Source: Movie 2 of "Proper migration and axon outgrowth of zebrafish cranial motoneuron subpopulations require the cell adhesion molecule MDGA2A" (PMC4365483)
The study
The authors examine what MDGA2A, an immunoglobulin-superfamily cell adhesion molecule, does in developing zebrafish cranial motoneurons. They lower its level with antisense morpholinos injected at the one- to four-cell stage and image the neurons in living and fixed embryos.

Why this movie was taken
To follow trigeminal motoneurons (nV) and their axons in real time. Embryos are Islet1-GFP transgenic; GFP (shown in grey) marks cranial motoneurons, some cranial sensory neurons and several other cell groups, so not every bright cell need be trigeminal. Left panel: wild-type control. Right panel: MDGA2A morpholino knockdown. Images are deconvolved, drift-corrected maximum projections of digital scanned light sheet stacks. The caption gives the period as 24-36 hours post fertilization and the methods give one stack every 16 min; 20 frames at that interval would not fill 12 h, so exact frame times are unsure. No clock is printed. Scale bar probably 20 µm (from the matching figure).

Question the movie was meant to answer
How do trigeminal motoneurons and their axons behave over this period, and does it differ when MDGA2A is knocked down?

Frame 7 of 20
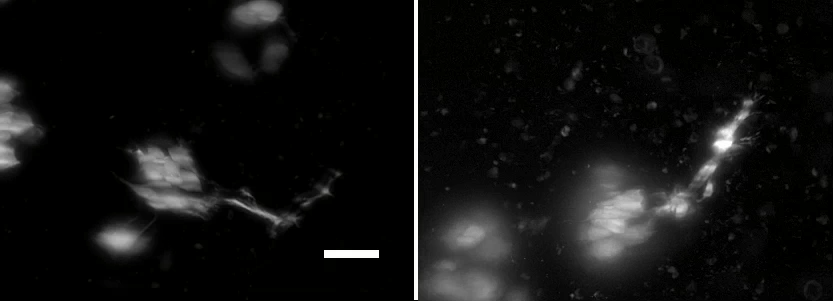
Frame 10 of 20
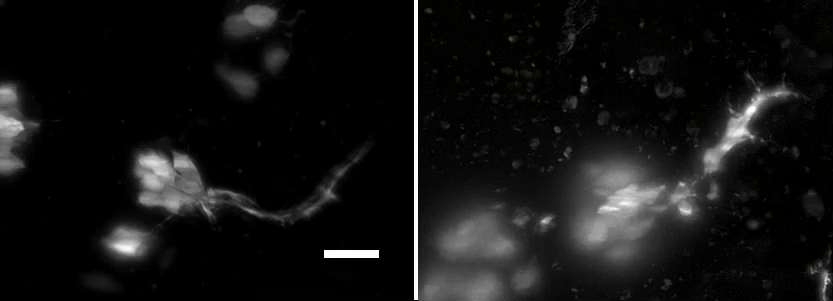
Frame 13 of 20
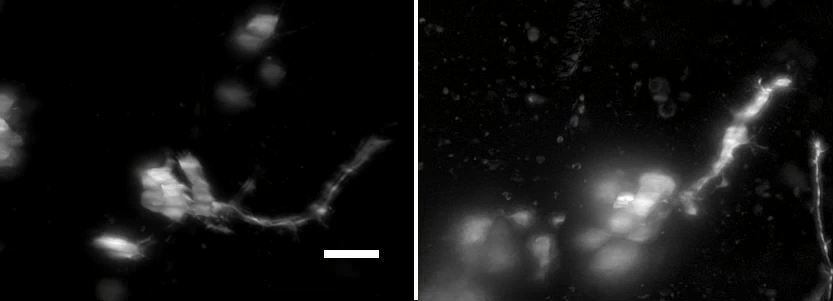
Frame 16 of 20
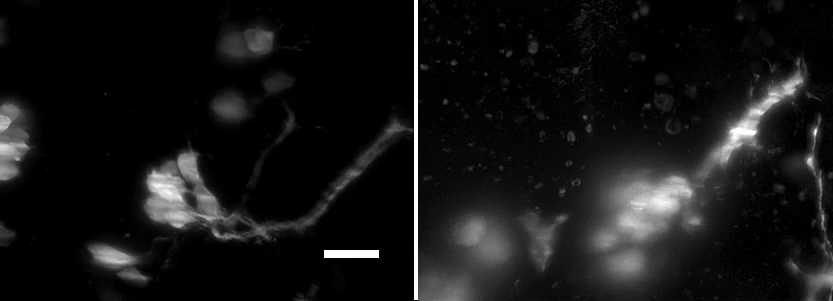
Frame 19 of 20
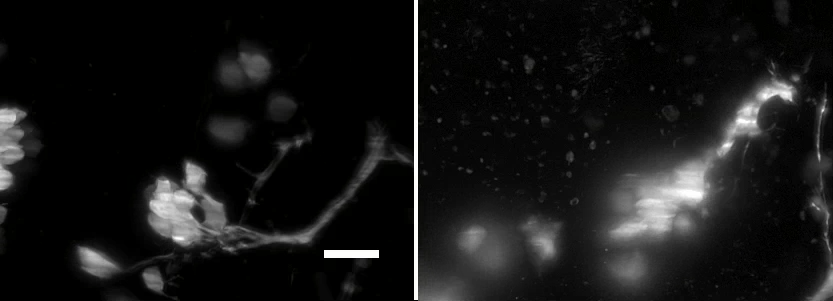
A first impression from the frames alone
A nearly stationary body is overtaken by the advancing soma cluster, giving an internal reference for soma displacement. Seen: a bright node sits where the nerve meets the gap in the early frames. From about frame 9 a rounded body hangs there on a thin neck. It shifts only several micrometres, mostly sideways to the nerve, and dims, while the leading edge of the cluster moves along the nerve and passes it at about frames 16 to 19. By frame 20 it can no longer be told apart from the cluster. Inference: the cluster slides relative to a local landmark, which whole-tissue drift or poor drift correction would not produce. The node may mark the nerve exit or an anchored axon crossing, so the cluster could be crossing the exit at this time. The notes judged displacement only against a distant neighbouring group. Whether the body is a soma, an axon swelling or a non-neuronal cell is unknown.

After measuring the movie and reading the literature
Nerve cell cluster slides past a small bump
In one zebrafish embryo with lowered MDGA2A, the group of jaw nerve cells moves along its own nerve past a small fluorescent bump that does not go with it; what the bump is, and whether it marks the way out of the brain, was not tested.

The deciding tests cannot be run: the movie is a projection with one label, so depth, the nature of the body and the position of the nerve exit are untested. What can be seen comes from one body in one knockdown embryo.

There, the trigeminal motor cluster is joined to its nerve by a narrow bridge. A bright node on the bridge becomes, from about frame 9, a small rounded body on a neck. The cluster then advances and the body does not go with it. The cluster's mean position moves about 15-18 µm along the nerve between frames 7 and 19, and its trailing edge follows, even with a neighbouring cell excluded. Along the nerve the front draws level with the body at about frame 13; by frame 19 it is ahead on all six axes tried.

Is the body a fixed mark? Only in part. Relative to a neighbouring cell it moves 3 µm while the cluster moves 17 µm. Relative to the facial nerve root it moves about 9.5 µm, mostly sideways to the nerve and slightly back. The tissue therefore deforms. Still, against both references body and cluster go opposite ways along the nerve, which rigid drift cannot produce. After frame 16 the body is larger and blurrier and may be another object.

In other movies, Movie 3's right panel is the same embryo. The one independent knockdown embryo shows the advance (about 20 µm) but no lasting body, only a changing mesh and one brief blob. Controls are not still: their cluster masks shift about 8 µm over the same frames and 10-13 µm over the longer Movie 1, so growth contributes. By eye the control cluster does not cross its own junction mesh; I did not track that mesh.

The likeliest identity is a transient axonal swelling or loop; a stalled soma is the main rival. The step from landmark to nerve exit is not supported.

The source paper already reports the biology: knockdown trigeminal neurons migrate along the axon bundle, with this embryo in Fig. 4A, intensity in Figs 4B and S3, and ectopic cells counted in Fig. S4. It does not mention the body or an internal reference. Motor somata following axons into the periphery is known from chick and mouse cord, and zebrafish facial motoneurons leave the hindbrain by another route.

What is left is a modest internal control for a published result. Unprojected stacks with laminin and exit-glia labels, in several embryos, would decide whether the cluster crosses the exit.

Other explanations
1. Displaced trigeminal soma that stalls, about 20%. For: late size 69-74 µm²; ectopic somata on the nerve in Fig. S4. Against: 27-59 µm² in frames 8-16, strand-like origin, no nucleus seen.
2. Non-neuronal GFP cell or debris, about 10%. For: dims. Against: continuous neck to the axons.
3. Different objects in successive frames, about 30%, compatible with the above. For: size, blur and an 8 px step at 16-17. Against: continuous in frames 9-15, by which time overtaking has begun on nerve-aligned axes.
4. Rigid drift or registration makes it all, under 5%. Non-rigid tissue growth contributes part, about 50%: controls shift outward too and the two references move apart.
5. Body at another depth, so passing is only in projection, about 30%. Not testable here.
6. Body marks the hindbrain exit and the cluster is leaving the brain, about 15%. No label; the control has comparable junction structures.

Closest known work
Nearest: PMC4365483 (source, opened), same embryo, same soma migration along the nerve; left as new is only the local-reference comparison. PMC2131750 (opened, passages): motor somata follow axons into ventral roots after loss of Npn-2, Plexin-A2 or Sema6A; same kind, but chick/mouse spinal cord and fixed tissue. PMC2238753 (opened, first part): Sema6A knockdown lets chick motoneurons stream out along ventral roots. PMC2857861 (opened, passages): isl1:GFP facial motoneurons leave the zebrafish hindbrain through laminin holes that do not match nerve exit points; live, but different nerve and route. PMC5877811 (search opening only): hindbrain neurons enter cranial nerves without netrin-1. PMC3113314 (search opening only): MDGA2 in commissural axons.

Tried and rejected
My first reading that most of the body's sideways shift is shared drift: withdrawn, because it rested on one neighbour cell and the facial root moves the other way. Skin-speckle drift: where tracking worked, specks move about 4-7 px down per frame, and it failed elsewhere, so skin is not a reference. Left small cell: tracking jumped, dropped. Lead edge in frames 11-12 and 20: mask joins node or nerve, larger opening used in a check. mB as a second embryo: rejected. Following the body after frame 20: it merges and later bodies cannot be linked. mA lead-edge jump at frames 23-24: partly mask joining the nerve, so the centroid is quoted. Saturation: at most 165 pixels in the right panel.

